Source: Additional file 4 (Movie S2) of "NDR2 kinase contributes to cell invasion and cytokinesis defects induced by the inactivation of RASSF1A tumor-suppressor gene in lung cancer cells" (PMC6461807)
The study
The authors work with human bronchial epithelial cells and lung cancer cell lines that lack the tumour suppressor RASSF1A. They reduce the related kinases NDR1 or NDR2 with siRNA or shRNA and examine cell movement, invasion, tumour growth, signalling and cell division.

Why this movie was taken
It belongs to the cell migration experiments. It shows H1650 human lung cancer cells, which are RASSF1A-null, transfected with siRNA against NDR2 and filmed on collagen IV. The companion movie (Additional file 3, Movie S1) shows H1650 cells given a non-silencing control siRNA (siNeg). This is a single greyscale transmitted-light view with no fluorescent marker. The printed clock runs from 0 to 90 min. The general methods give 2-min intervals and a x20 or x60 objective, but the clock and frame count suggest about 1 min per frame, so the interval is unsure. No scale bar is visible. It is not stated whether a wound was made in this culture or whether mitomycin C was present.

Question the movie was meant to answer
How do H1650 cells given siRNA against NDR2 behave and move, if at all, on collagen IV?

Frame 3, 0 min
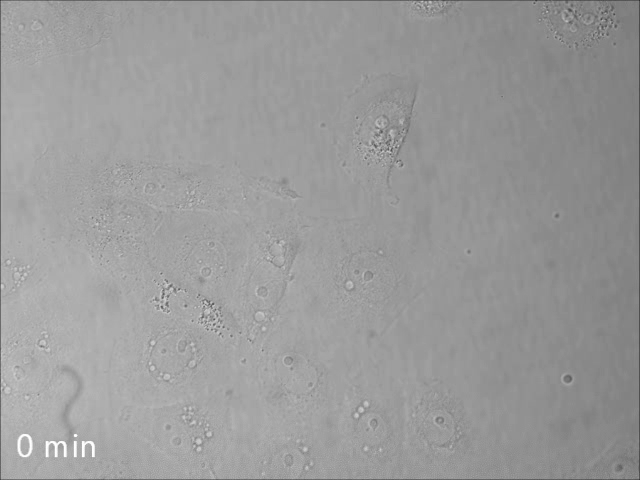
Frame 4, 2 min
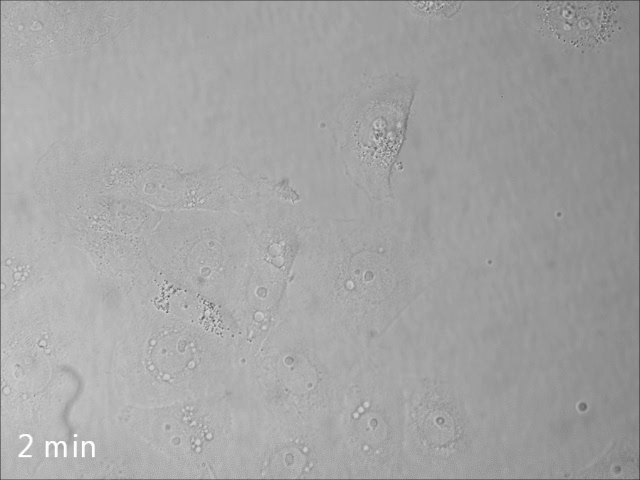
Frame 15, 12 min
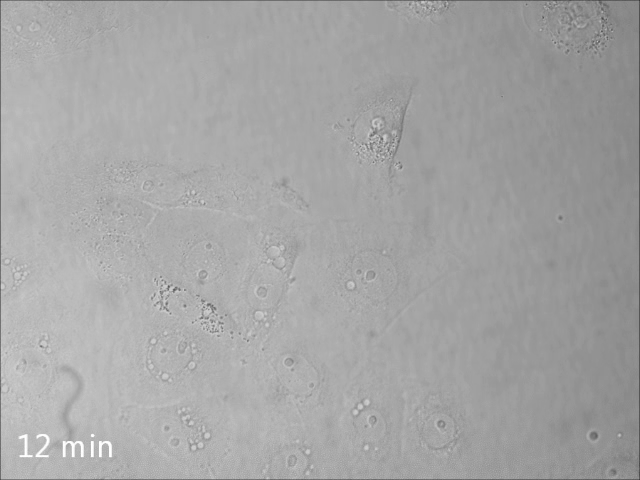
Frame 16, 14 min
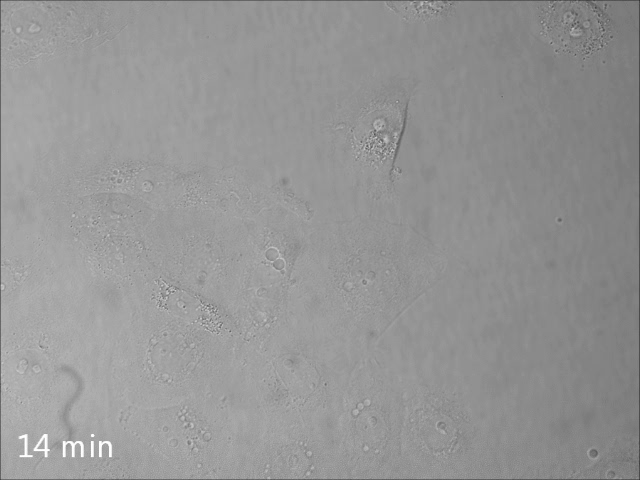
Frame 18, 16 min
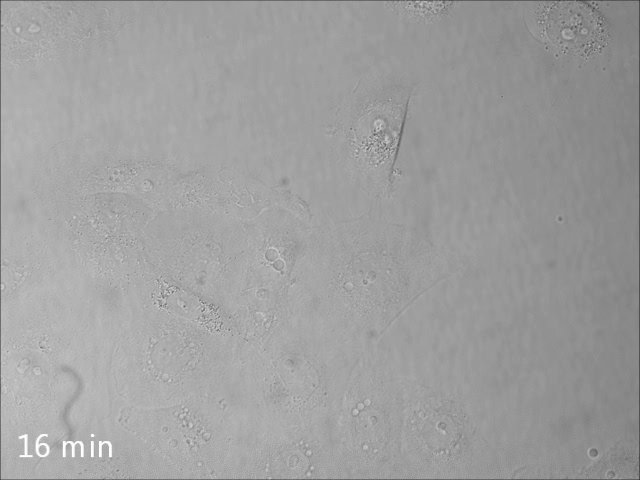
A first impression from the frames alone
Fast nuclear spinning stops well before the same cell rounds. Seen: three nucleoli turn together quickly during about the first 20 min, slow, and hardly turn after about 62 min. The cell then rounds at 86-90 min. Known: dynein and microtubules can rotate nuclei, and nucleus-centrosome coupling is remodelled in late G2 and prophase. Inference: spinning followed by arrest could mark a G2-to-mitosis change in nuclear coupling, or the order could be chance, as this is one cell. The real sampling is about 2 min, so with three similar nucleoli a fast turn could be under- or overcounted.

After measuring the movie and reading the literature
A cell nucleus spins, then stops before rounding
In one lung cancer cell the nucleus turned about two full circles inside a cell body that hardly turned, fast at first, then slowly, and had almost stopped about 24 minutes before the cell rounded up, apparently to divide; another nucleus in the same film made about one full turn without rounding.

What the movie cannot test comes first. Only one cell rounds, so a link between stopping and mitosis rests on 1 of 1 cells. The one available test of specificity went against it: of 2 clear spinners among 13 tracked nuclei, 1 did not round.

The spin itself is real. In the upper-right cell, two large nucleoli and one small one turn clockwise by about 700 degrees in 84 min. The movie has about 46 distinct images at 2-min steps. Speed is about 15 deg/min at first, about 24 at 14-22 min, about 6 from 22 to 62 min, then 1.6, with no net change from 74 to 84 min. Whole-disc correlation gives the same course with a lower total, 537-597 degrees. The cytoplasm ring turned 18 degrees, so the nucleus turned within the cell. Weak points: hand placement was not blinded, two defocused time points at 10-12 min were bridged, and at 42-48 min the nucleoli fall almost in line, so tilt or internal movement adds to the turning.

The cell rounds at 86-90 min. Nucleolar fading and thread-like texture just before suggest mitosis; division is not seen, and siNDR2 raises DNA fragmentation in H1650, so death is not excluded.

The largest slow-down comes at 22 min, over an hour before rounding; only the final near-arrest, from 62 min, lies about 24 min before it. The left-edge nucleus makes about one turn (350 degrees by eye, 228 by tracker) at about 4 deg/min without lasting arrest. Ten other nuclei net 18 degrees or less, which excludes stage or focus artefact; an upper-centre nucleus (114 degrees) is uninterpretable.

In siNeg, 0 of 35 tracked objects exceed 42 degrees, and a montage of 24 shows no large turn. Very slow turning could be missed. The control is confluent and the siNDR2 field sparse, so this says nothing firm about NDR2. No other opened movie follows a cell from interphase into mitosis.

The paper's text, Fig. 1 and Figure S2 do not report nuclear rotation. The nearest paper opened, PMC10791920, mentions nuclear rotation during prophase as cells round; left as new is only the order, spin nearly ended before rounding, in one cell. Nuclear rotation is long known (established knowledge).

I commit to ordinary nuclear rotation in a cell that then rounds, about 75%; a true pre-mitotic arrest, about 12-15%. Cause and motor are untested.

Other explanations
1) A G2-to-mitosis change in nuclear coupling stops the spin (about 0.15). For: near-arrest from 62 min, about 24 min before rounding; G2-specific motor recruitment to nuclear pores is known (PMC2850381 abstract). Against: the largest slow-down is at 22 min, over an hour before rounding; residual turning to 74 min; 1 cell; a nucleus in a cell that did not round also rotates.
2) NDR2 loss or low density permits rotation (about 0.2 as a contributor, compatible with the above). For: 2 of 13 tracked nuclei in siNDR2 against 0 of 35 objects in siNeg. Against: one movie each; the control is a confluent sheet beside a gap and the siNDR2 field is sparse; 10 of 13 siNDR2 nuclei turned 18 deg or less net.
3) Nucleoli exchanging places or aliasing (about 0.05). For: triangle collapse at 42-48 min, gap at 10-12 min. Against: same cyclic order before and after, small steps, whole-disc correlation.
4) Focus/stage or repeat-frame artefact (about 0.01). Against: 10 neighbours in the same frames show 3-18 deg net; the 22-min slow-down meets no image jump.
5) Rounding is death and not mitosis (about 0.12). For: siNDR2 raises DNA fragmentation in H1650 (Fig. S2C); the movie ends before any division. Against: smooth rounding with retraction fibres and no blebbing.

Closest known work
NEAREST OPENED: PMC10791920 (keyword search): states that cell rounding allows nuclear rotation during prophase, citing Nunes et al. 2020. Same: nuclear rotation near mitotic entry. Differs: there rotation accompanies rounding; here it nearly ends before. Left as new: only this order and a two-turn extent, in one cell.
PMC2850381 (keyword search; abstract): BICD2, dynein and kinesin-1 position nucleus and centrosomes in G2; 'rotat' finds only image-rotation controls.
PMC7262599 (keyword search): prophase perinuclear actin and centrosome positioning; rotation there is of the spindle axis.
PMC10338514, PMC13434721, PMC8014196, PMC3296292 (keyword search): no match for rotation terms.
From memory, not opened: dynein-driven nuclear rotation in fibroblasts (Levy and Holzbaur 2008), spinning nuclei without lamin B1 (Ji 2007), actomyosin-driven rotation (Kumar 2014). Leads only; my searches did not retrieve them, and one attempted id was not in the open collection.

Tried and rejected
Polar correlation as the only measure: kept as a check, because it undercounts the target (537-597 against about 700 deg) and the left-edge nucleus (228 against about 350 deg). Upper-centre cell (114 deg by tracker) not counted as a spinner: one clear nucleolus, and its granules and cell edge reorient; counting it would make 3 of 13. siNDR2 against siNeg as a knockdown effect: rejected, density differs and one movie each. HBEC-3 division movies for the pre-mitotic phase: no pre-rounding interval. The siNeg rounded cell at (425,150) spreads and does not enter mitosis from interphase, so it is no comparison. Literature: ten searches, none retrieved a primary paper on nuclear rotation in cultured cells, so absence in print is not established.

